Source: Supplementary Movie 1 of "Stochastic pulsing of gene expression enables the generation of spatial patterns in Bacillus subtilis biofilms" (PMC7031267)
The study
The authors use fluorescent reporters and confocal microscopy to follow the activity of the general stress response sigma factor σB, and sporulation, in B. subtilis (NCIB 3610 background) biofilms.

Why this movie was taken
It films a live biofilm in cross-section. Cells were inoculated where a cut face of MSgg agar meets the glass bottom of a dish, grown at 30 °C and imaged through the glass. The strain is ΔrsbRU, which lacks the environmental stress input to σB; it was used so that repeated laser light would not activate σB through that input. Red is PsigA-RFP, a constitutive reporter; green is PsigB-YFP, a reporter of σB activity; the channels are merged. Single panel; scale bar 100 µm. The printed clock is hours:minutes from inoculation, from 12:13 to 59:53, about 10 min per frame. No label says which side of the biofilm faces air and which faces agar.

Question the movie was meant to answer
Where and when is the σB reporter expressed across the biofilm as it grows, and does the biofilm's shape change?

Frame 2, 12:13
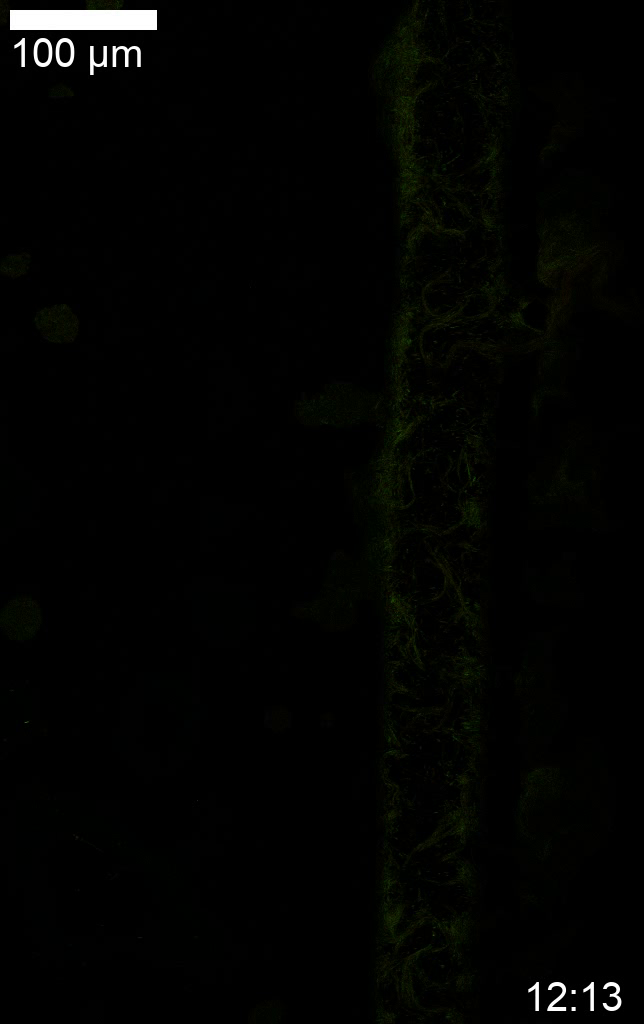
A *Bacillus subtilis* biofilm begins as motile cells that switch to chains of non-separating, matrix-secreting cells. As it thickens, cells at different depths come to experience different supplies of nutrients and oxygen. PsigA-RFP reports housekeeping transcription and so marks cells generally, while PsigB-YFP reports σB activity. The anti-sigma factor RsbW holds σB inactive until dephosphorylated RsbV draws RsbW away. Environmental stress acts on RsbV through the phosphatase RsbU, which this strain lacks, whereas energy stress acts through RsbQ and RsbP, which should remain. Any rise in σB activity therefore probably reflects energy state or spontaneous activity in the circuit, and the movie asks where it arises as depth develops.

At 12 h the population is young and sparse. Cells occupy a strip about 65 µm wide, packed most densely along its two margins, while long chains and bundles loop across a mostly open interior, as expected if daughters stay attached. Separate rounded clusters, some about 30 µm across, look like microcolonies beside the strip. Both reporters are barely detectable without tenfold brightening, so σB output per area is low, and at that gain the balance between them is unreliable. No depth pattern in σB is established yet, and the air side cannot be identified.

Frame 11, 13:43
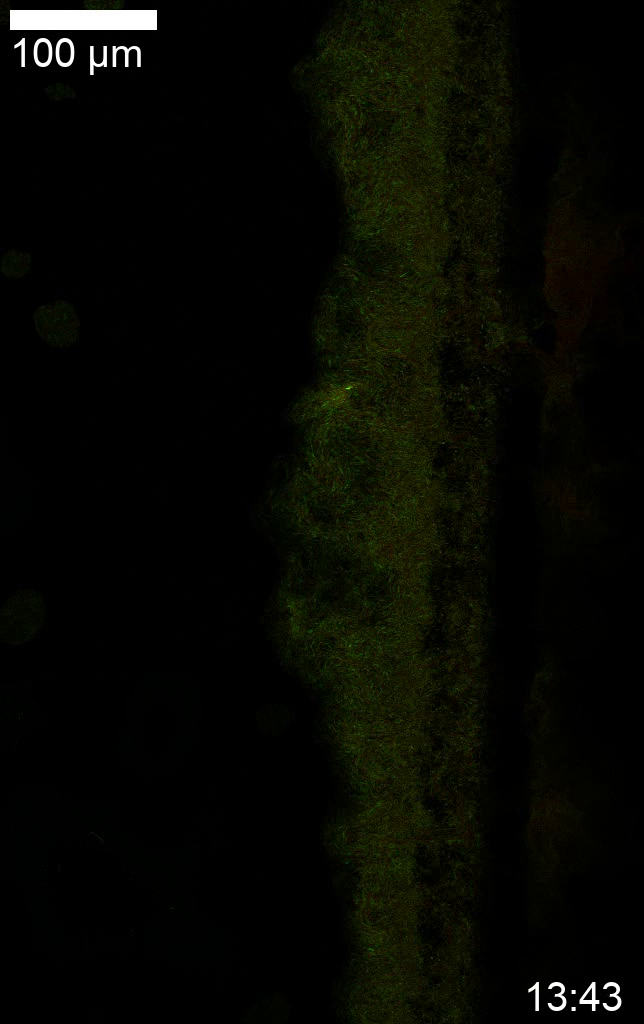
The biofilm is growing fast and mainly toward one side. Over 90 min the dense layer on the expanding margin thickens from roughly 15 µm to about 65 µm, and to about 120 µm in the largest lobes, which absorb neighbouring clusters, while the opposite, straighter margin barely moves. That layer alone would need two to three doublings, fast for 90 min, so cells recruited from the interior or from outside the focal plane probably contribute; the dense layer also spreads inward over the open strip. The looping chains give way to scattered short cells by about 12:43; they may have separated or been packed into the layer.

The isolated clusters gain only about 15–30% in area, so they are probably poorly supplied with nutrients. That tentatively places agar toward the stationary margin and air toward the lobes.

Both reporters brighten, largely because cells are denser. Within the lobes, cells differ in their balance of PsigB-YFP to PsigA-RFP, and the outer regions lean slightly toward PsigB-YFP, while the patch beyond the stationary margin shifts toward PsigA-RFP. At such low signal, this is not yet a clear σB gradient.

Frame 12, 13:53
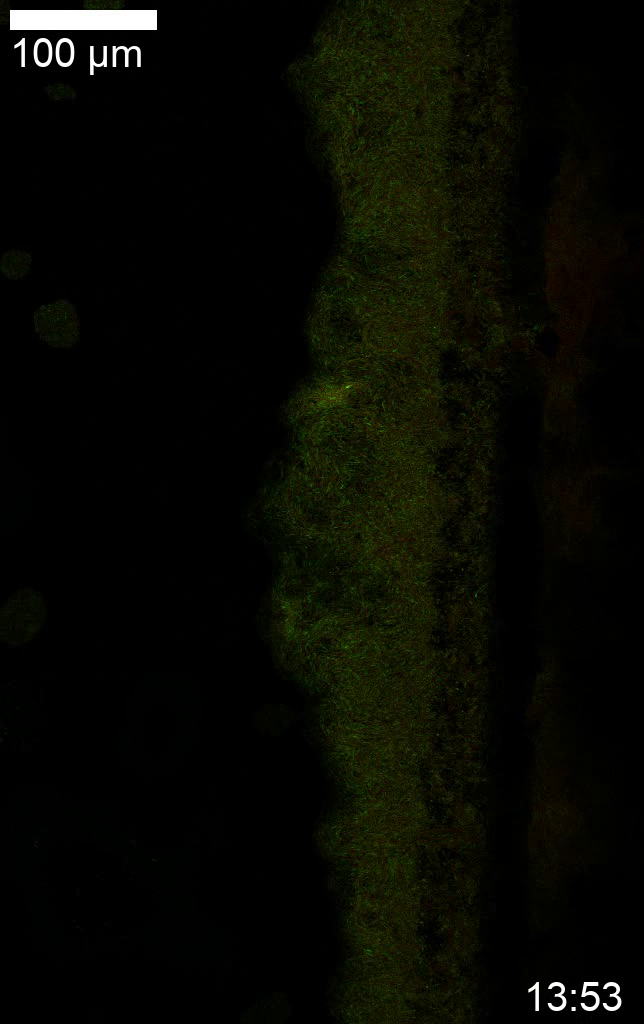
The biofilm keeps growing at about its earlier pace, with no new σB pattern. The expanding edge advances roughly 3–7 µm in ten minutes along most of its length, in line with the average rate since 12:13, while the straight opposite margin stays put. The cells behind the edge travel with it: a bright cell cluster about 40 µm inside moves outward by 2–3 µm, and cells in the lobes around it by up to about 4 µm, with the shift shrinking with depth. Growth is therefore spread through the lobes, with inner cells pushing outer ones outward, rather than confined to the rim.

Within the lobes, cells lie in curved streams, probably because crowded, elongating rods align as they push past one another.

Cells with more PsigB-YFP remain scattered among weaker neighbours, mostly in the lobes. This suggests cell-to-cell variation in σB output. Under energy stress σB fires in pulses of about an hour in other work (PMC10431680), so ten minutes at this weak signal cannot resolve them.

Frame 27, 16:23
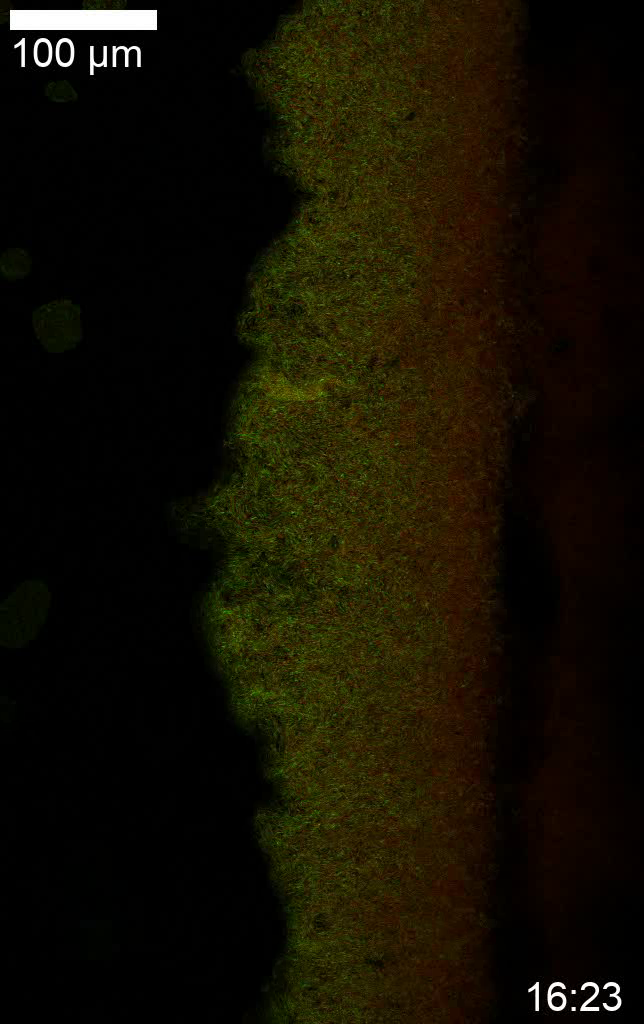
The biofilm now develops a pattern across its depth: PsigA-RFP increasingly dominates near the stationary margin, while cells with stronger PsigB-YFP remain mixed among weaker neighbours through the expanding side. The sparse zone along that margin fills by about 15:03, and the imbalance becomes clear only afterwards. If agar lies there, well-fed cells probably sustain housekeeping transcription with little σB activity, while distant cells face energy stress. Fast growth diluting stable YFP, or low oxygen limiting fluorophore maturation, could also contribute. The blurred RFP near that margin may include out-of-focus light, so the ratio remains tentative.

The expanding edge advances roughly 30–55 µm, slowing steadily from about 22 to 13 µm per hour, perhaps as nutrients or oxygen become limiting. The bright cluster moves outward by about 20 µm while the edge beside it gains about 40 µm, and cells deeper than roughly 100 µm hardly move. Expansion is thus distributed through the outer 100 µm, each layer carried outward by growth beneath it.

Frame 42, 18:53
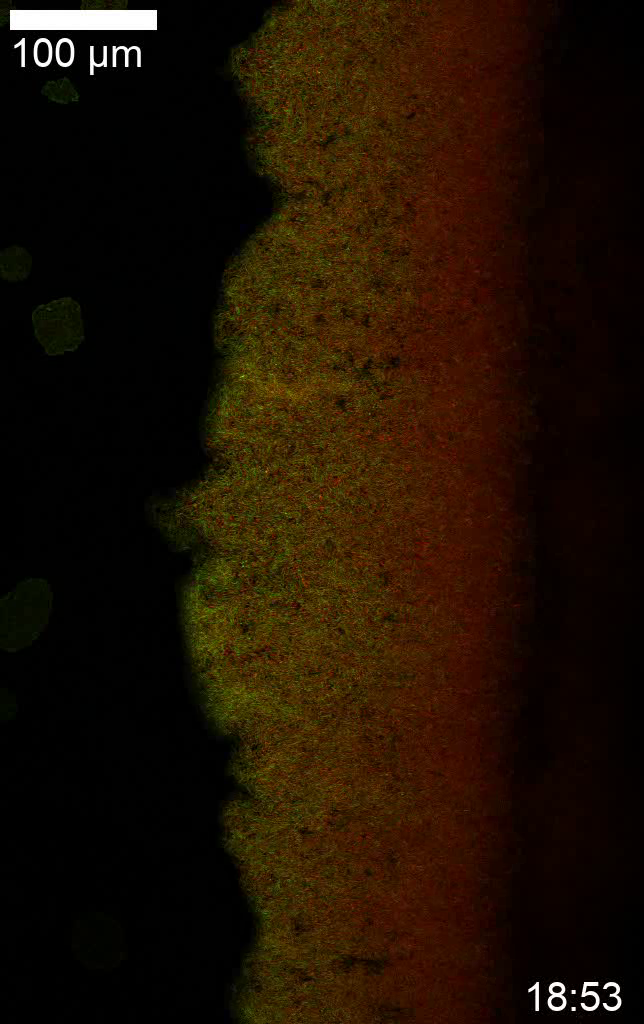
The biofilm is still thickening, but more slowly: the expanding edge gains about 11–27 µm in 2.5 h, less than half its previous pace. The bright cluster moves outward by only about 5 µm while the edge beside it gains about 15 µm, and dark gaps midway through the biofilm stay still, so expansion on this side is now confined to the outer part. The formerly stationary margin also spreads roughly 8–20 µm, filling voids beyond it; cells behind it move with it by about 10–15 µm, so this is real growth in the opposite direction from a still middle.

PsigA-RFP rises throughout, by half or more in most places. PsigB-YFP still rises in the outer half but falls by roughly 10–15% from the middle inward toward the smooth margin, so the depth pattern forms partly by loss of YFP there. Growth diluting YFP faster than σB replaces it fits this, since those cells are expanding. RFP maturing more slowly than YFP could add to the shift, as could out-of-focus light near the margin. No burst of σB activity appears.

Small dark gaps multiply inside the biofilm, perhaps matrix, fluid or cells that have lost fluorescence. Most isolated clusters grow slowly, but the largest, which emerged faintly on the lobed side around 16:00, reaches about 40 µm across.

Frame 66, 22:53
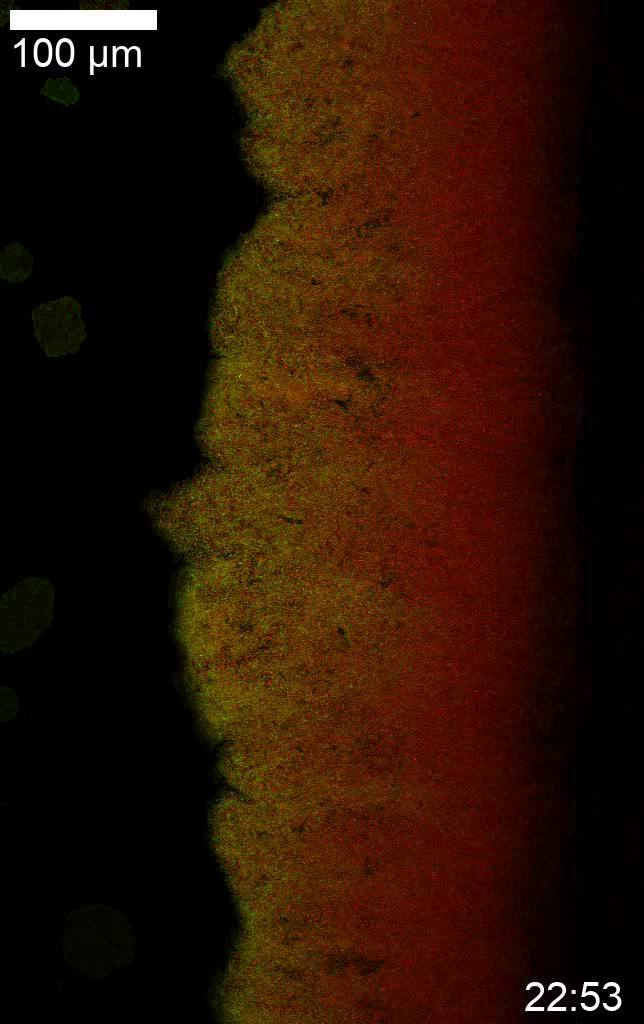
The biofilm's main spread has switched sides. The lobed edge gains only about 3–15 µm in 4 h, whereas the once-stationary margin advances roughly 20–28 µm at a steady pace. Cells in the smooth half travel with it, by about 5 µm near the middle and 20 µm closer to the face, while cells in the lobed half come almost to rest. Growth therefore continues mainly in the smooth half, and the advance is not just brightening of a blurred edge. A blurred PsigA-RFP patch beyond that face fades as the biofilm spreads toward it.

Continued expansion here would fit feeding from agar on this side, but solid agar should resist spreading, although cells could creep between agar and glass; air could instead supply oxygen for growth and RFP maturation. Orientation is best left open.

PsigA-RFP nearly doubles close to the smooth face and rises about a third elsewhere. PsigB-YFP climbs in the lobed rim, stays level midway and falls slightly in the expanding zone, so the depth pattern sharpens. Slow-growing cells keeping YFP while growing cells dilute it fits this, but so does uneven depth or focus. The largest isolated cluster widens from about 40 to 52 µm; the others hardly enlarge.

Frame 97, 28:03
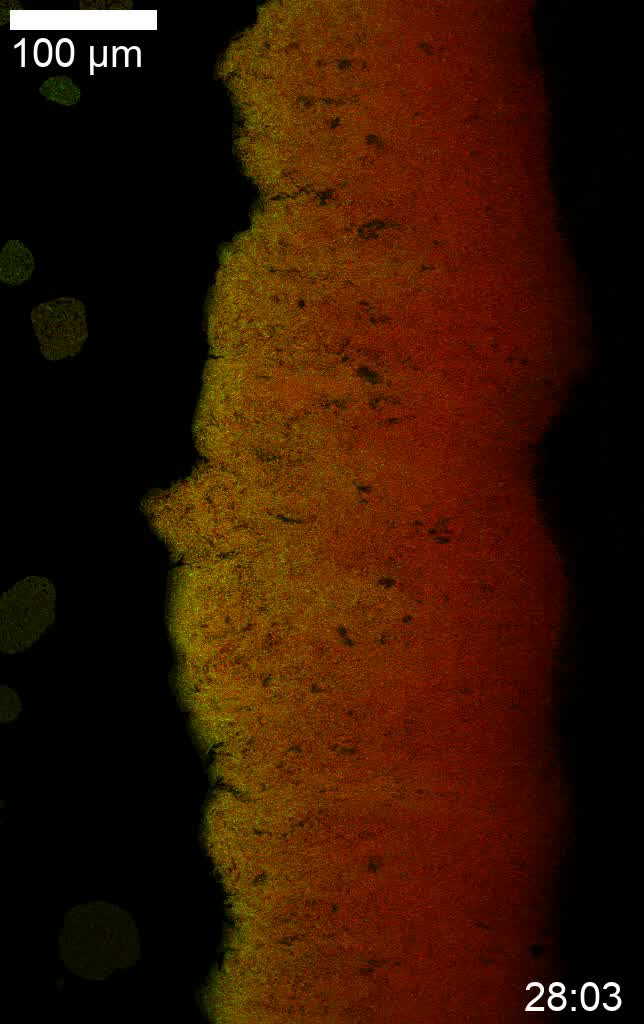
The biofilm is changing shape rather than thickening: its smooth margin stops spreading evenly and becomes scalloped. A shallow inward notch appears by about 24:33 and deepens until it lies about 35 µm behind the neighbouring bulge. Parts of this margin retreat by roughly 25 µm, although its earlier blur makes the amount uncertain. The lobed edge gains at most about 7 µm and the lobed half is still, yet cells in the smooth half keep moving toward their face, by about 5–14 µm. Cells are thus still pushed toward a face that no longer advances, so some probably detach or leave the focal plane there.

Growth confined within a stiff matrix probably builds compression that buckles this face, as in wrinkling of other *B. subtilis* biofilms; uneven growth could also contribute. A free surface or compliant agar could each permit this, so orientation stays open.

PsigB-YFP rises by up to about half in the lobed rim, but PsigA-RFP rises faster there, by about 70%, confining the most PsigB-YFP-rich balance to a rim roughly 30–40 µm deep. σB output therefore builds up without a surge and is outpaced by housekeeping output. The isolated clusters brighten in both reporters and enlarge only slightly, suggesting reporter accumulation with little growth to dilute it.

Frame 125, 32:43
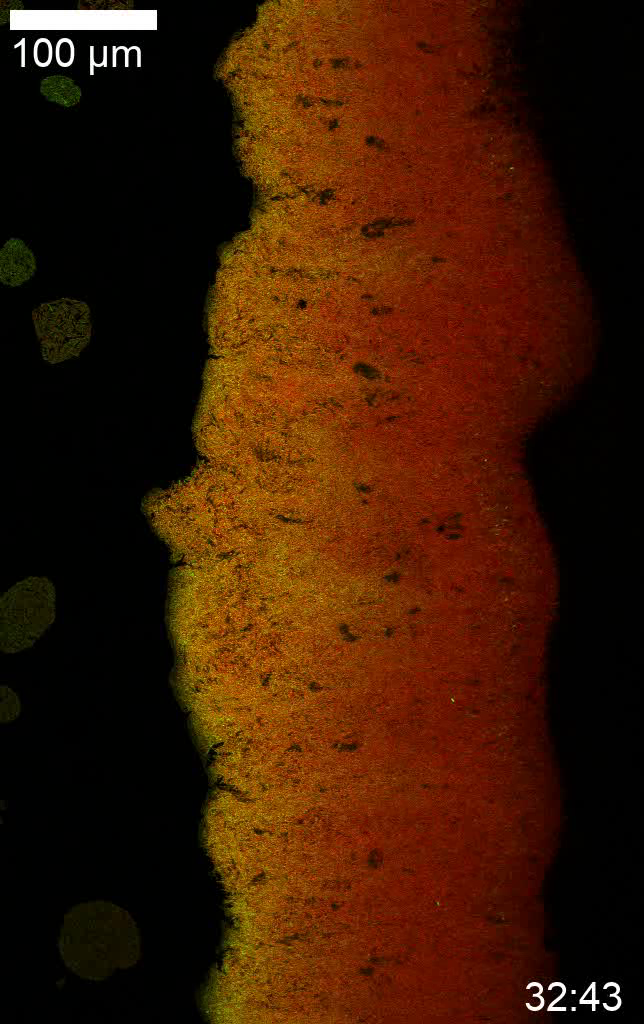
The biofilm keeps folding along its smooth margin without adding thickness. The notch reaches about 7–10 µm further in while the neighbouring bulge gains only a few micrometres, making the fold about 50 µm deep. The lobed edge and lobed half stay fixed, but cells in the smooth half still drift about 2–9 µm toward their face even where it retreats. Growth there has therefore probably not stopped; its product is lost from the plane at the face. Near the upper end the margin recedes roughly 15 µm and turns ragged, so cells there are probably detaching or lifting, and buckling alone is not enough.

PsigA-RFP keeps rising in the lobed half, by about a quarter, further lowering the σB-rich balance of the rim, but hardly rises at the smooth side. PsigB-YFP also rises, by about 10–20% in the lobed half and by more in relative terms from its very low level near the smooth face. σB output is thus increasing gently at all depths without a surge, and still contributes most in the rim.

From about 30:00, sparse bright specks appear on the smooth side. They may be single cells with high σB output, or spores or debris scattering light; the merged signal cannot tell.

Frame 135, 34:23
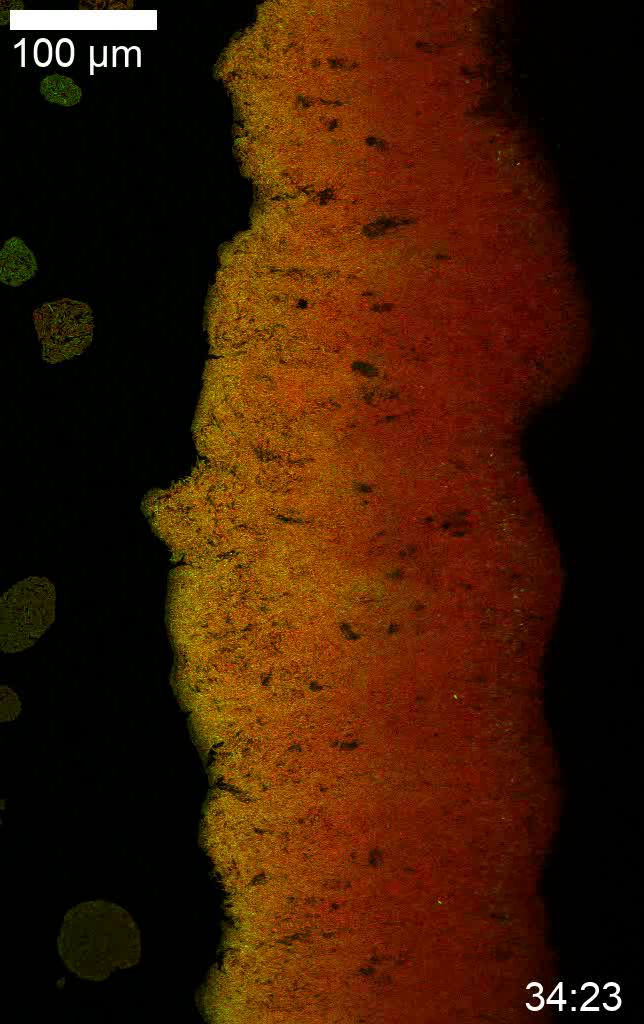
The biofilm's lobed half is at rest while its smooth half still creeps. Cells in the smooth half drift another 1–3 µm toward their face, yet the face does not advance as a whole: the large bulge recedes by about 4–7 µm, the notch barely deepens, the bulge on the notch's other side advances about 4 µm, and the ragged upper margin retreats by about 8 µm. Folding has nearly stalled, and cells reaching this face are probably detaching, lysing or lifting from the focal plane instead of thickening the layer.

Neither reporter shows a dependable change. Cells near the smooth face end about 5% weaker in PsigA-RFP, but the loss arrives in one step at 34:03, touching every depth at once after a steady level, and the lobed half then recovers. A brief imaging change therefore explains it better than lysis or falling σA-driven transcription, because stable fluorescent protein in cells that hardly grow should not drop in ten minutes. PsigB-YFP holds level and still contributes most in the lobed rim.

The bright specks persist on the smooth side, but they cannot yet be assigned to σB activation or sporulation.

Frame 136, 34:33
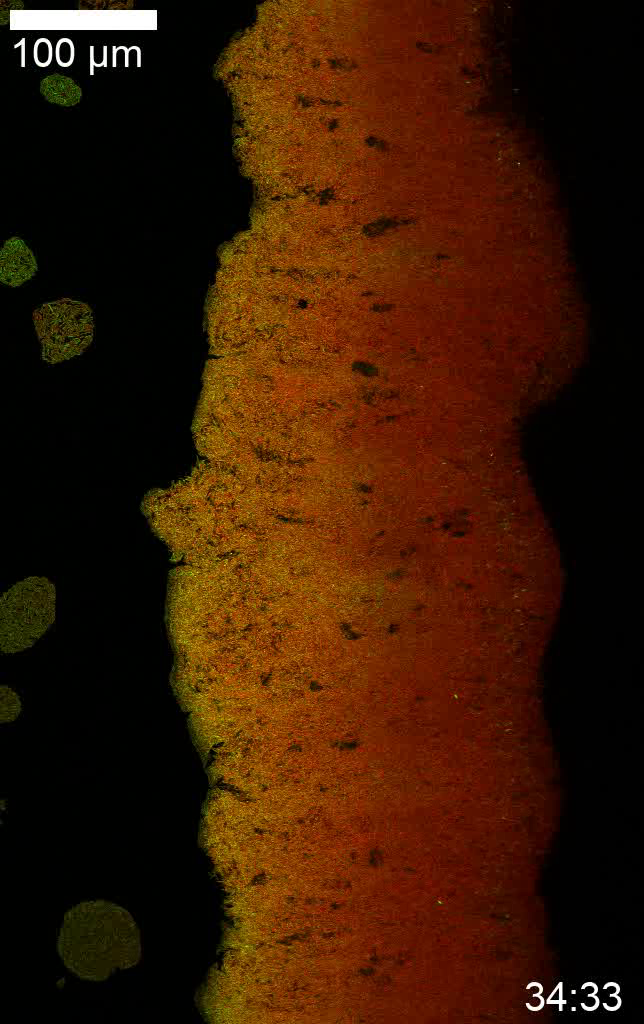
The biofilm is mechanically still over these ten minutes: both margins, the notch and the internal gaps hold position, so neither growth nor folding is detectable. Its thick layer nonetheless appears dimmer, by about 4–8% from inside the lobed rim to the smooth side, and PsigA-RFP and PsigB-YFP fall by similar fractions. The isolated clusters do the opposite and brighten by about a quarter to a third. PsigB-YFP still contributes most in the lobed rim and shows no surge, so the depth pattern is unchanged.

Cells cannot dilute or turn over stable fluorescent protein this broadly in ten minutes without growing, and lysis or falling transcription should not lower both reporters alike in one population while neighbouring clusters gain both. A small shift in focus or in image processing is more likely, and this step should not be read as falling σA activity or as cell death.

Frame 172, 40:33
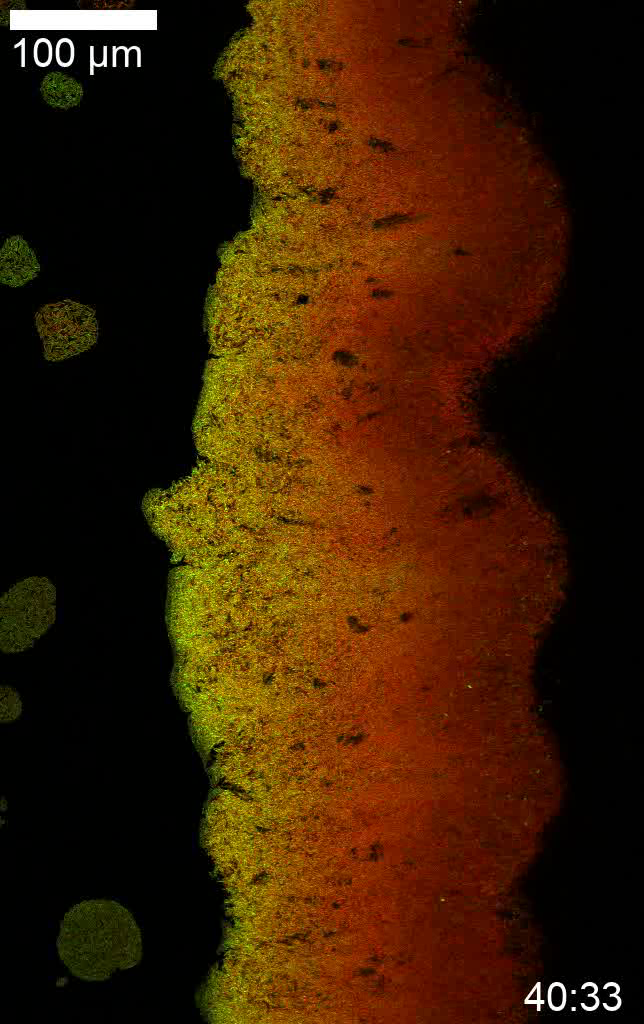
The biofilm now shifts its balance toward PsigB-YFP across its lobed half. YFP had been creeping up there all along, but RFP rose faster; from about 35:00 PsigA-RFP plateaus while YFP climbs about 40% in the rim, a third just inside it and a fifth midway, so the ratio turns upward for the first time. The smooth face gains none and stays RFP-dominated. Isolated clusters brighten in both reporters, but the flat RFP in the lobed half and flat YFP at the smooth face argue against a general detection shift. Nongrowing cells may retain YFP that growth would dilute, but its rise needs continued synthesis or maturation. With RsbU absent, energy stress through RsbP or spontaneous circuit activity could drive it.

The smooth face folds again. The main notch deepens about 30 µm, fastest after 38:33, and shallower notches form below it. Gaps behind the notch move up to about 13 µm toward the lobes, while gaps behind neighbouring bulges move similarly outward. This strengthens buckling, although a fringe fading from the upper bulge by 37:33 suggests cells also leave or lift. The dimming at 34:33 does not continue, supporting an imaging cause.

